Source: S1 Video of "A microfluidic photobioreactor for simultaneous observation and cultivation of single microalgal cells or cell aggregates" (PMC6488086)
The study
The authors built a PDMS-glass microfluidic chip with shallow chambers (4.5 µm high, about 80 × 90 µm) that hold algae in a single layer, and an LED unit mounted in the objective revolver of an inverted microscope. They test the system with the green microalga Chlorella sorokiniana (strain 211-8k) at three light intensities.

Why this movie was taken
It is the example for the lowest of the three intensities, 19 µmol/(m² s); the label in the frame prints "mmol", which disagrees with the paper's text. The alga is kept without acetate (TP medium, continuous flow in the supply channels, 30°C, ambient CO2), so it depends on light. One chamber is shown in a single panel, starting from one cell. Transmitted-light colour images, 40x air objective, no added marker or dye; green is the natural colour of the chloroplast. The methods give one image every 30 min; the printed clock runs from 0.0 to 30.0 hours. Scale bar 10 µm.

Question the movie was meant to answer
What does a single algal cell do over time at this light level, in size, appearance and number?

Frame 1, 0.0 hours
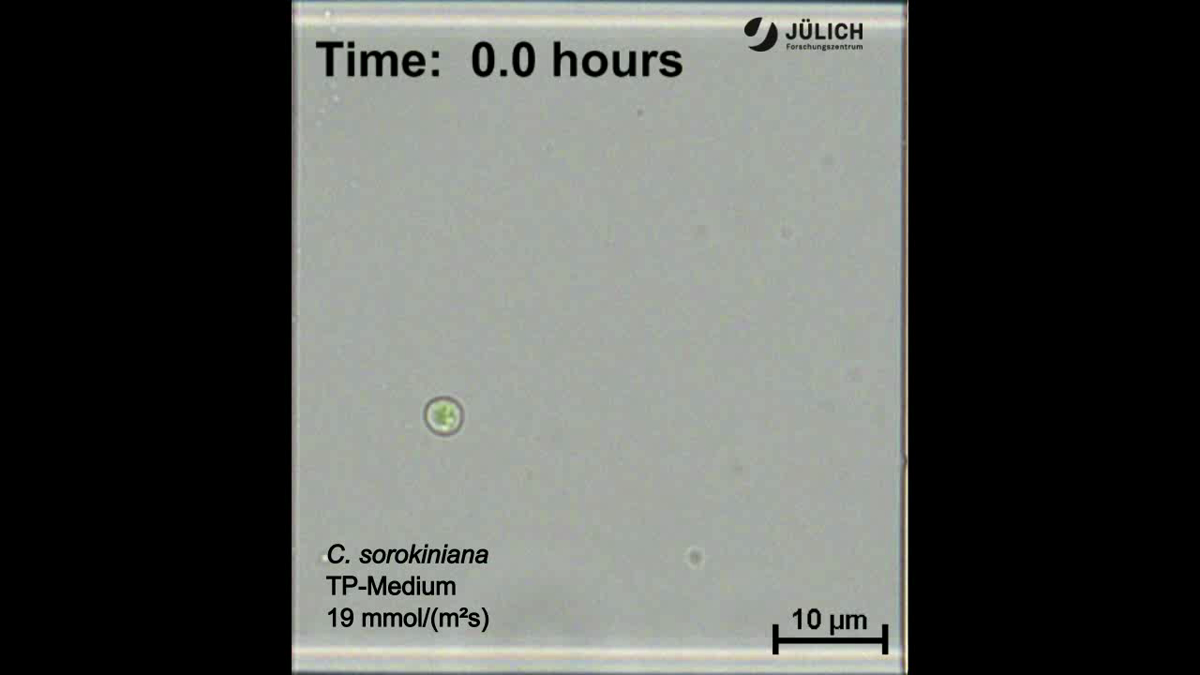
Chlorella sorokiniana is a non-motile, walled green alga whose single chloroplast occupies much of the cell. Chlorophyll captures light to make ATP and NADPH, and the Calvin cycle uses them to turn CO2 into sugars, starch and new cell material. With no acetate in the flowing medium, this cell has no supplied organic carbon, so light sets its energy budget. Chlorella is known to divide by multiple fission: a cell grows several-fold, its nucleus and chloroplast divide inside the mother wall, and the wall then ruptures to release autospores, often two, four or more. In related algae, more light and faster growth generally mean more daughters per mother. The experiment asks whether 19 µmol/(m² s) covers respiration and leaves enough surplus for growth and division.

At the start, one round, isolated cell sits in the chamber, about 3.5 µm across by the scale bar. That small size, with no internal partitions visible, suggests a young cell early in its cycle, though one frame cannot show its age. Chlorophyll is concentrated in an uneven central patch with a paler margin, so the chloroplast does not appear to fill the cell. The colourless particles nearby lack visible chlorophyll and are probably not algae.

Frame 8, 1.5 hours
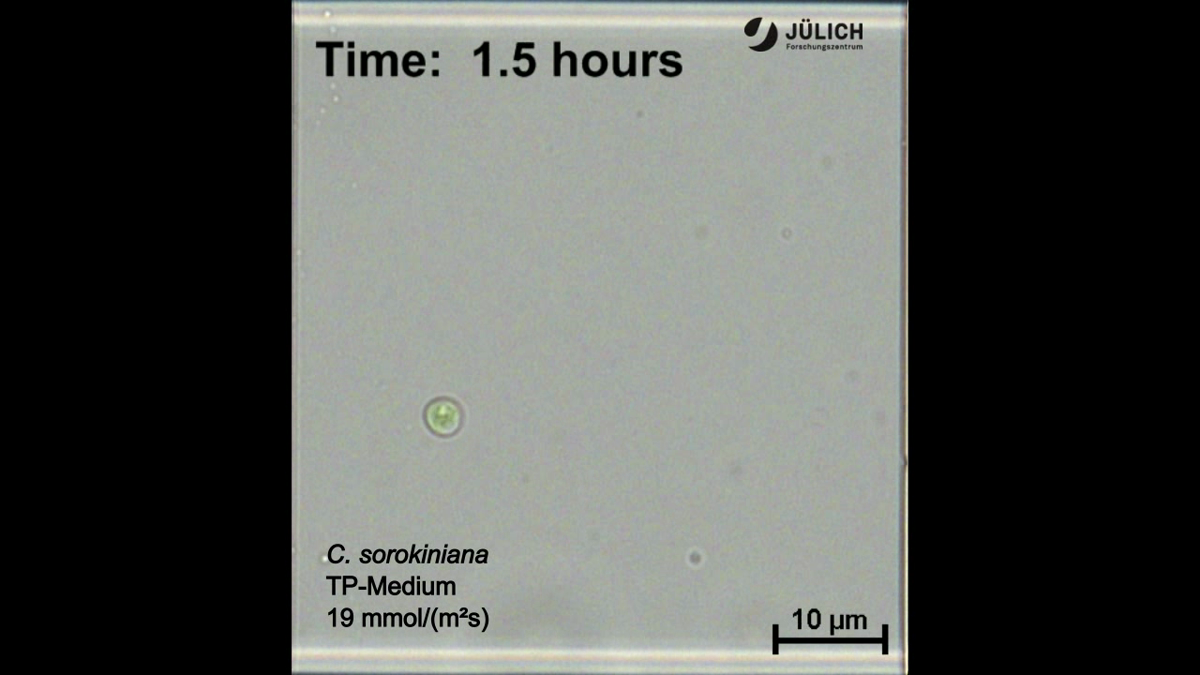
The cell remains single, round and undivided after 1.5 hours, still about 3.5 µm across, with no measurable growth. That does not mean photosynthesis fails to cover its costs at this light level. If the cell were doubling its volume every 8 hours, for example, its diameter would rise by only about 0.15 µm in this time, too little to read reliably here. It is probably fixing carbon and adding starch, protein and membrane slowly, but the frames cannot yet separate slow growth from mere maintenance.

The cell keeps its chlorophyll and smooth outline, so it shows no bleaching or collapse after loading. Chlorophyll now looks more evenly spread toward the wall, but nearby particles also changed sharpness, so a focus shift could explain this without chloroplast growth. This weakens my earlier reading that the chloroplast leaves a wide part of the cell unfilled. No internal partitions are visible, so there is no sign of autospore formation.

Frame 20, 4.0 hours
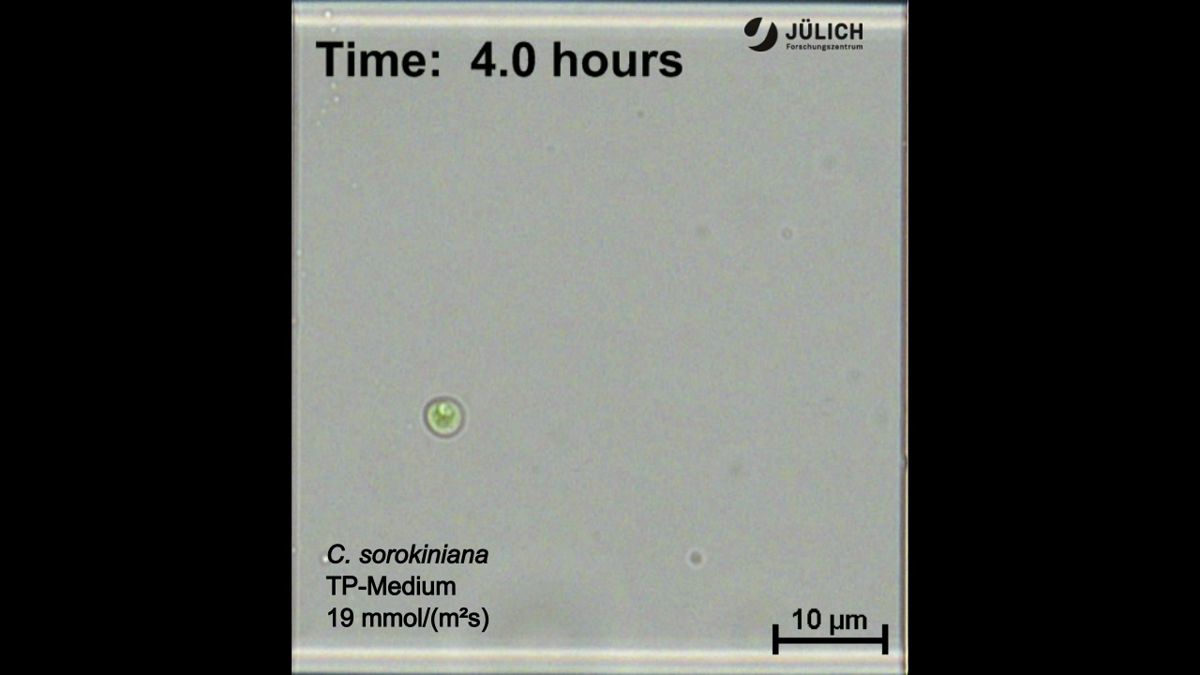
The cell is adding pigment faster than size. After 4 hours it remains single, round and undivided, and its width is within about 0.1 µm of the start. Doubling its volume every 8 hours would have added roughly 0.4 µm, so net growth has been slower than that. Yet its chlorophyll now absorbs about 40% more light than at 1.5 hours. The cell may be acclimating after loading: in other algae, dim light commonly raises chlorophyll per cell, which improves light capture. Low light may leave little carbon for expansion while this is built; starch could also rise without visible swelling.

The chlorophyll looks denser around a small bright, refractile spot near one side. That fits a cup-shaped chloroplast around a clearer region, perhaps its opening or a starch-sheathed pyrenoid, where Rubisco is concentrated; this strain is known to have a cup-shaped chloroplast with a pyrenoid and starch grains (PMC3639356). The spot shifts around the cell's interior between time points, so the cell is probably turning slightly in its chamber, though focus could contribute. No partition suggests autospore formation.

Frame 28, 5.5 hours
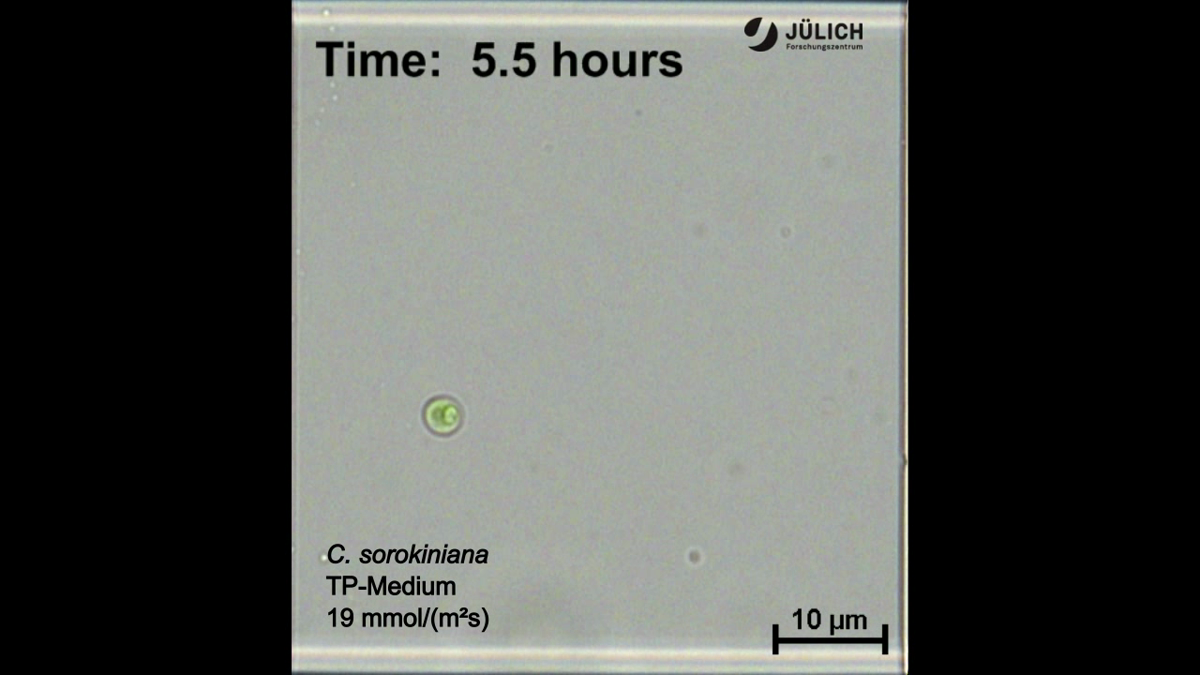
The cell is still in its slow phase. After 5.5 hours it remains single, round and undivided, and any gain over its starting diameter of about 3.5 µm is at most a few tenths of a micrometre, close to the reading error. An 8-hour volume doubling should have added about 0.6 µm by now, so sustained growth at that rate looks less likely. The cell could still be building starch or photosynthetic proteins without much swelling.

The refractile spot held its place near one edge until 4.5 hours, then lay about a quarter turn around the cell by 5.0 hours and stayed there. The cell probably rolled in place, though the chloroplast could have shifted inside a stationary wall. The spot now looks like a bright, partial ring with chlorophyll around it, which modestly favours a starch-sheathed pyrenoid over a simple chloroplast opening, though a vacuole or other refractile body remains possible. No partition suggests autospore formation, and the cell retains its chlorophyll.

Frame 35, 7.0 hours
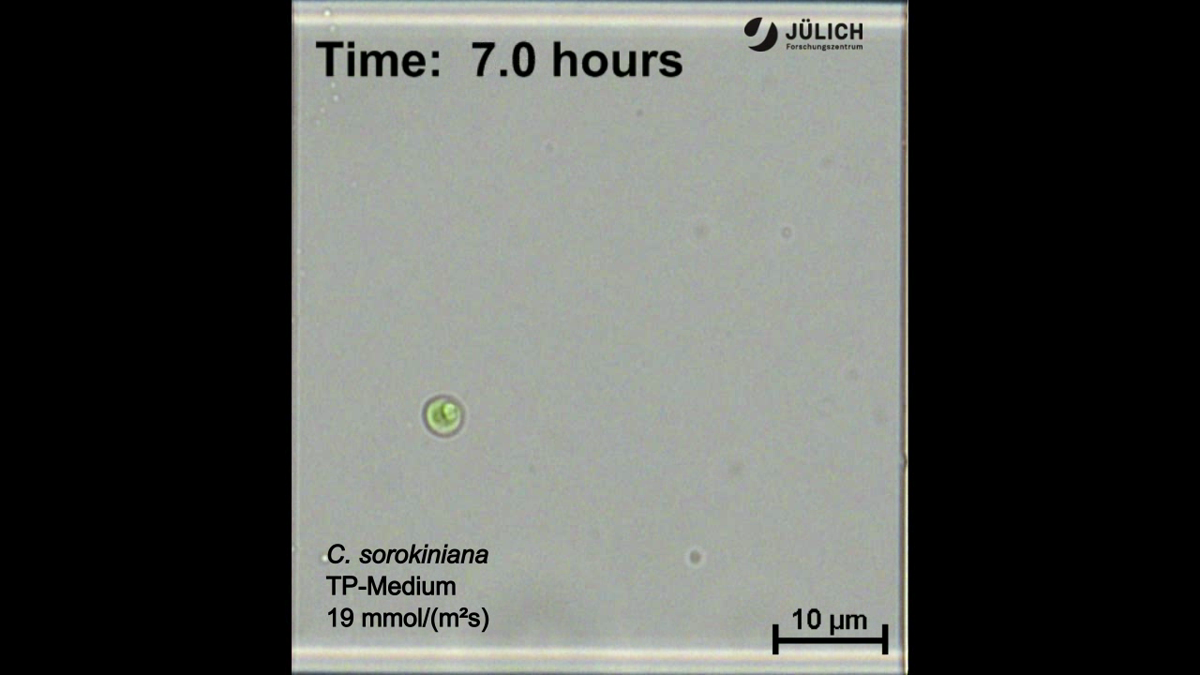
The cell remains in its slow phase, with no visible change in size or number. It is still single and round at 7 hours, and its diameter matches the 5.5-hour value within reading error. If it has gained no more than about 0.3 µm since the start, its average volume-doubling time is roughly 20 hours or longer. Photosynthetic income at this light level may therefore only modestly exceed respiration, or the cell may still be acclimating. In related green algae, cells must reach a critical size before committing to division; this cell may still be below it, and no partitions are visible.

The refractile body has shifted by a small fraction of a turn around the cell, still bordered by chlorophyll. Slight rolling is the simplest explanation, though movement inside the wall is possible. Its persistence suggests a lasting structure, but does not separate a starch-sheathed pyrenoid from a vacuole. The retained chlorophyll and smooth outline give no sign of bleaching or collapse.

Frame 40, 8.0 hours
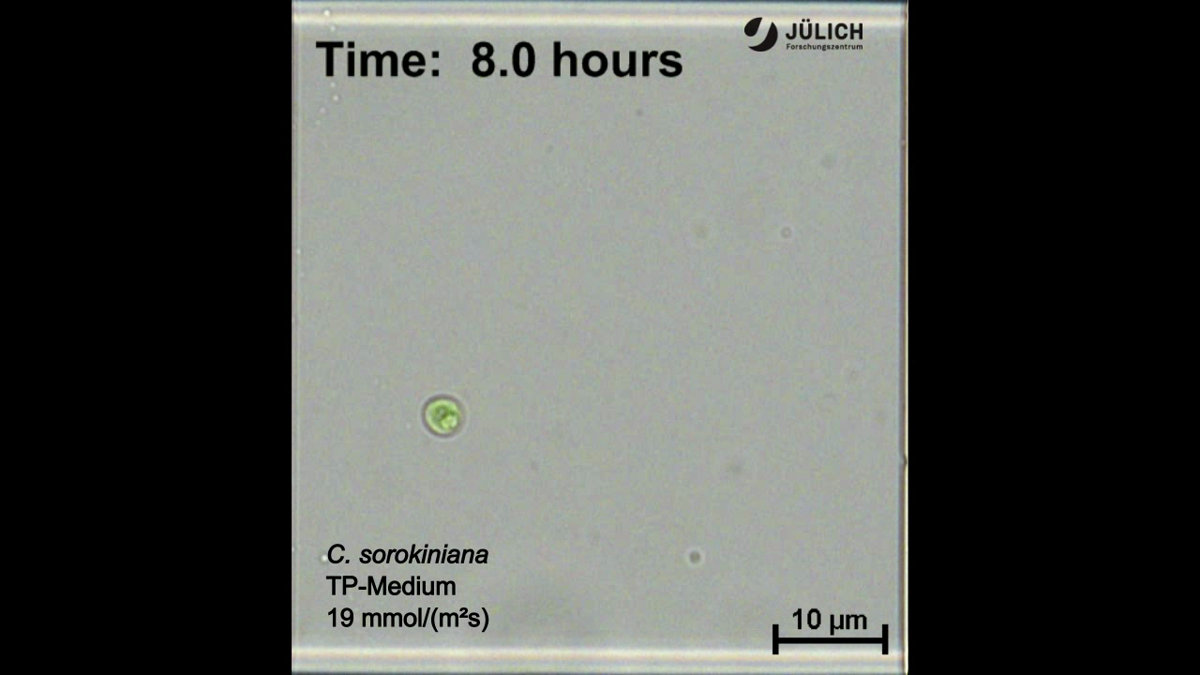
The cell is still hardly expanding, but it has been building its photosynthetic apparatus. At 8 hours it is single, round and undivided, with no measurable change in diameter since 7 hours. An 8-hour volume doubling would by now have widened it by about 0.9 µm; the real gain is at most about 0.2 µm. Chlorophyll absorption, however, is roughly twice that at the start, while volume has risen by less than about a fifth. The carbon surplus is therefore probably going partly into pigment and thylakoids, as expected of an alga acclimating to dim light, and perhaps into starch.

The refractile body moved around the cell's edge in one direction, by roughly a quarter turn over the hour, with an intermediate position at 7.5 hours, while the cell stayed in place. Chlorella has no flagella, so the cell is probably being rolled passively by slight fluid motion, although chloroplast movement inside the wall remains possible. The body looks smaller and less ring-like now, which could reflect tilting or focus rather than starch being used up. No partitions suggest autospore formation.

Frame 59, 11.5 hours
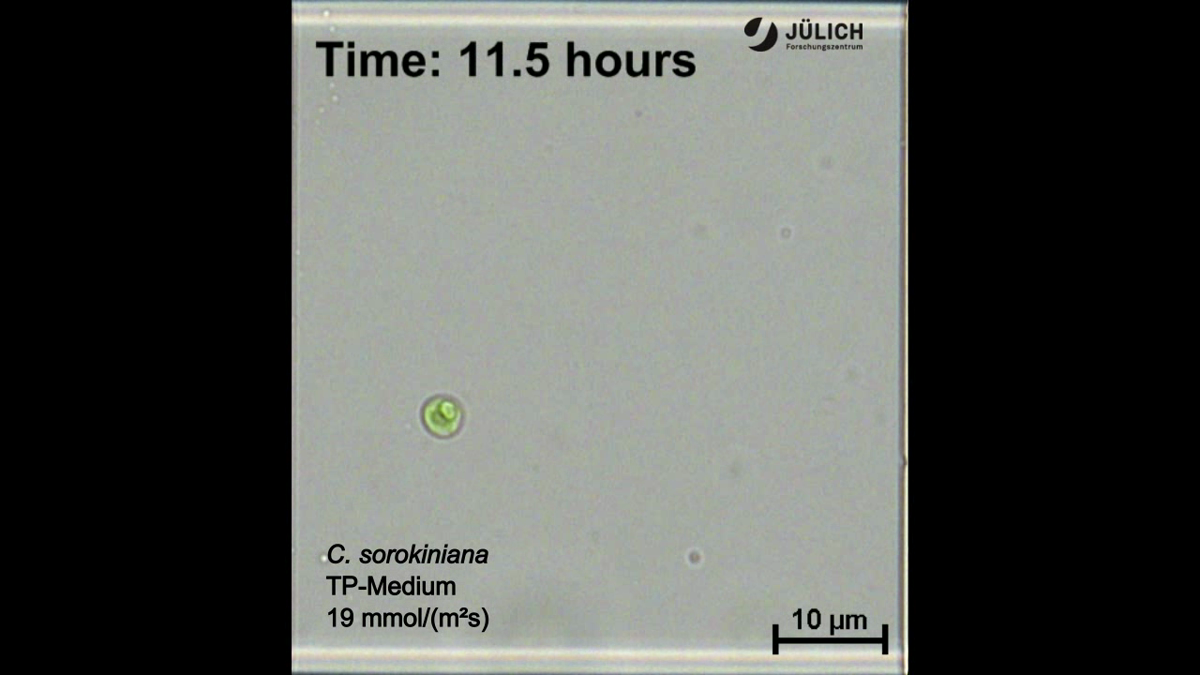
The cell is leaving its slow phase and has begun to enlarge. At 11.5 hours it is single, round and undivided, and it has widened by about 0.1-0.15 µm since 8 hours, a gain that accumulates steadily across the intervening time points. Its volume is now about 1.2-1.3 times the starting value. The average doubling time since the start is still about 30 hours or longer, but growth over this interval is faster than that. Chlorophyll absorption has risen by over a third in the same interval, so photosynthesis is probably paying for both more pigment and expansion; a larger light-harvesting apparatus may itself be helping growth to pick up.

The refractile body went about two-thirds of the way around the cell between 8 and 10.5 hours, passing through intermediate positions in one direction, then stayed near one edge. The cell itself stayed in place, so slow passive rolling fits, but rotation of the living contents inside a stationary wall would look the same. The body is again large and ring-like beside dense chlorophyll, so its smaller appearance at 8 hours was probably tilt or focus, not starch consumption. No partitions suggest autospore formation.

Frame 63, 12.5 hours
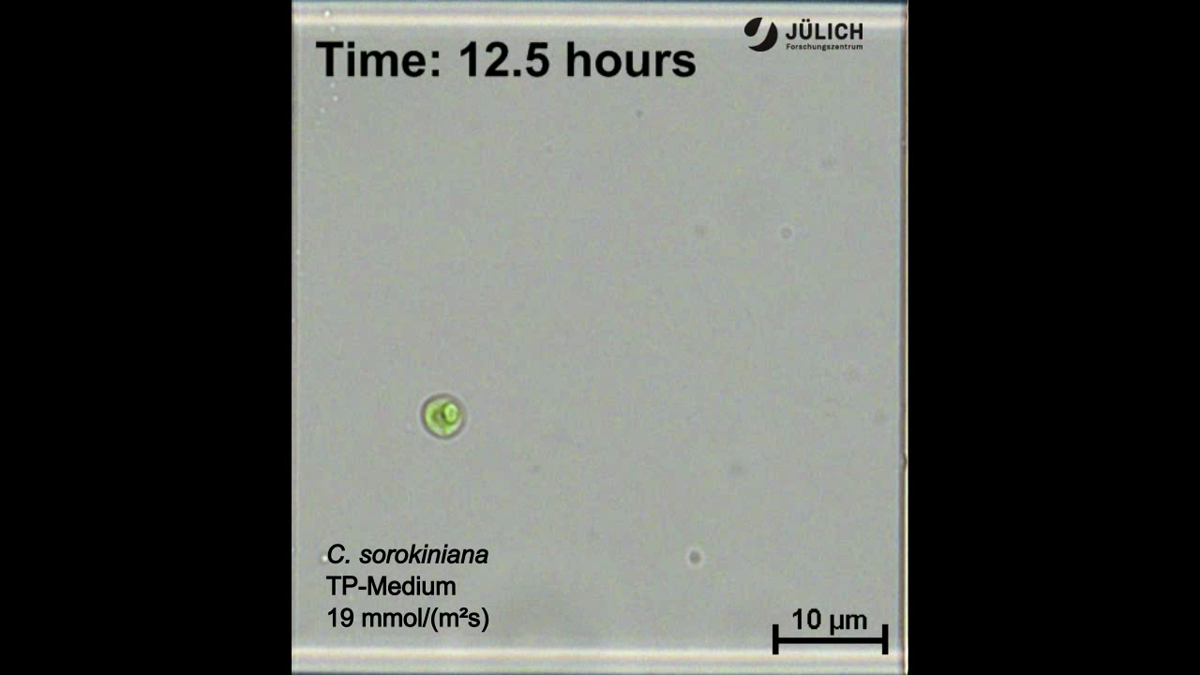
The cell is still single, round and undivided, and it continues to enlarge slowly. Its outline is about 0.1 µm wider than at 11.5 hours, in line with the gradual rise since about 8 hours. The total gain of roughly 0.3-0.4 µm means its volume is about 1.3-1.4 times the starting value, an average doubling time of about 26-34 hours. Because the first hours contributed little, the current rate is faster, nearer one doubling in about 18 hours. That fits photosynthesis earning a carbon surplus over respiration even in this dim light.

The refractile body keeps its ring-like form and has moved less than a tenth of a turn around the cell, much slower than between 8 and 10.5 hours. Slight rolling is enough to explain this. Chlorophyll still surrounds the body, which fits a pyrenoid; starch around the pyrenoid is known in this species (PMC4706179), but the frames do not prove it. No partitions suggest autospore formation.

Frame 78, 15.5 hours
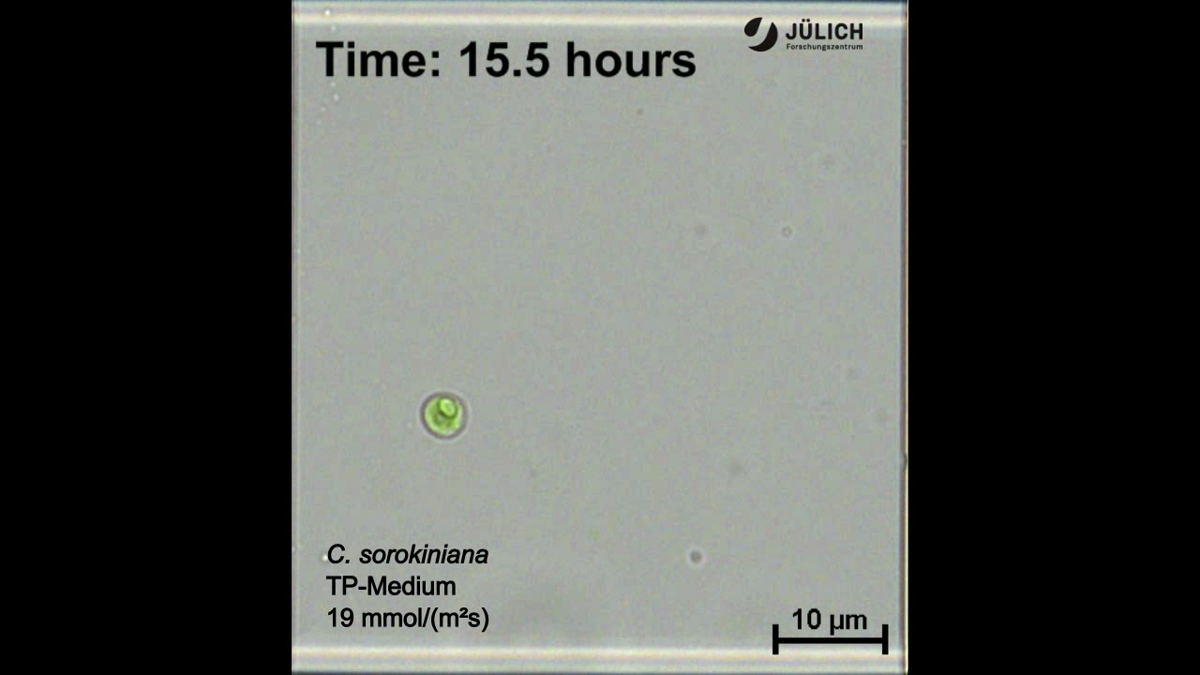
The cell is enlarging slowly but steadily, without entering division. It is about 0.15-0.2 µm wider than at 12.5 hours, continuing the rise of the preceding hours. A total gain of 0.5-0.6 µm means its volume is about 1.5 times the starting value, an average doubling time of roughly 24-27 hours; since about 8 hours the rate has been nearer one doubling in 18 hours. Photosynthesis is therefore probably earning a surplus over respiration at this light level, with some of the fixed carbon going into new wall and cytoplasm.

The refractile body stays on the same side of the cell, with small shifts and a net move of about an eighth of a turn at most, so rolling is now slight. It remains sharply rimmed, with dense chlorophyll beside it, which favours a pyrenoid, but that is still only one possible identity. The cell keeps a single interior with no visible partitions, so it is probably still accumulating material before any autospore formation.

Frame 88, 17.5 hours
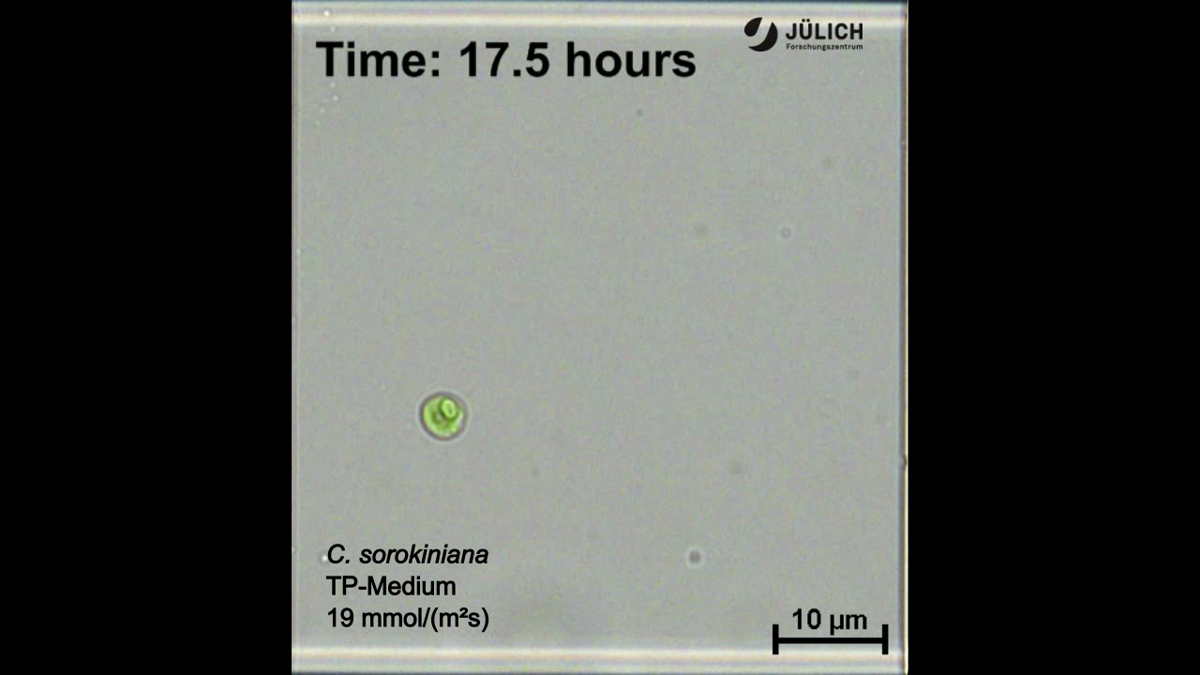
The cell is still in its growth phase and has not entered visible division: at 17.5 hours it remains single and round, with no partitions. It has widened by about 0.1 µm since 15.5 hours, which matches the trend of the preceding hours. Its volume is now about 1.6-1.7 times the starting value, and the recent rate corresponds to one doubling in very roughly 20 hours, a modest but sustained carbon surplus over respiration. Chlorophyll absorption has also continued to rise, faster than volume, so pigment is still being added as the cell grows.

The refractile body has stayed on the same side of the cell throughout, with only a slight shift, so the earlier rolling has nearly stopped. The cell may have stuck to the glass, or enlargement may be leaving it less room in the 4.5 µm-high chamber; weaker fluid motion would look the same. The body keeps its bright interior, sharp rim and neighbouring dense chlorophyll, so it is a lasting structure, but this still does not separate a starch-sheathed pyrenoid from a vacuole. The cell shows no bleaching.

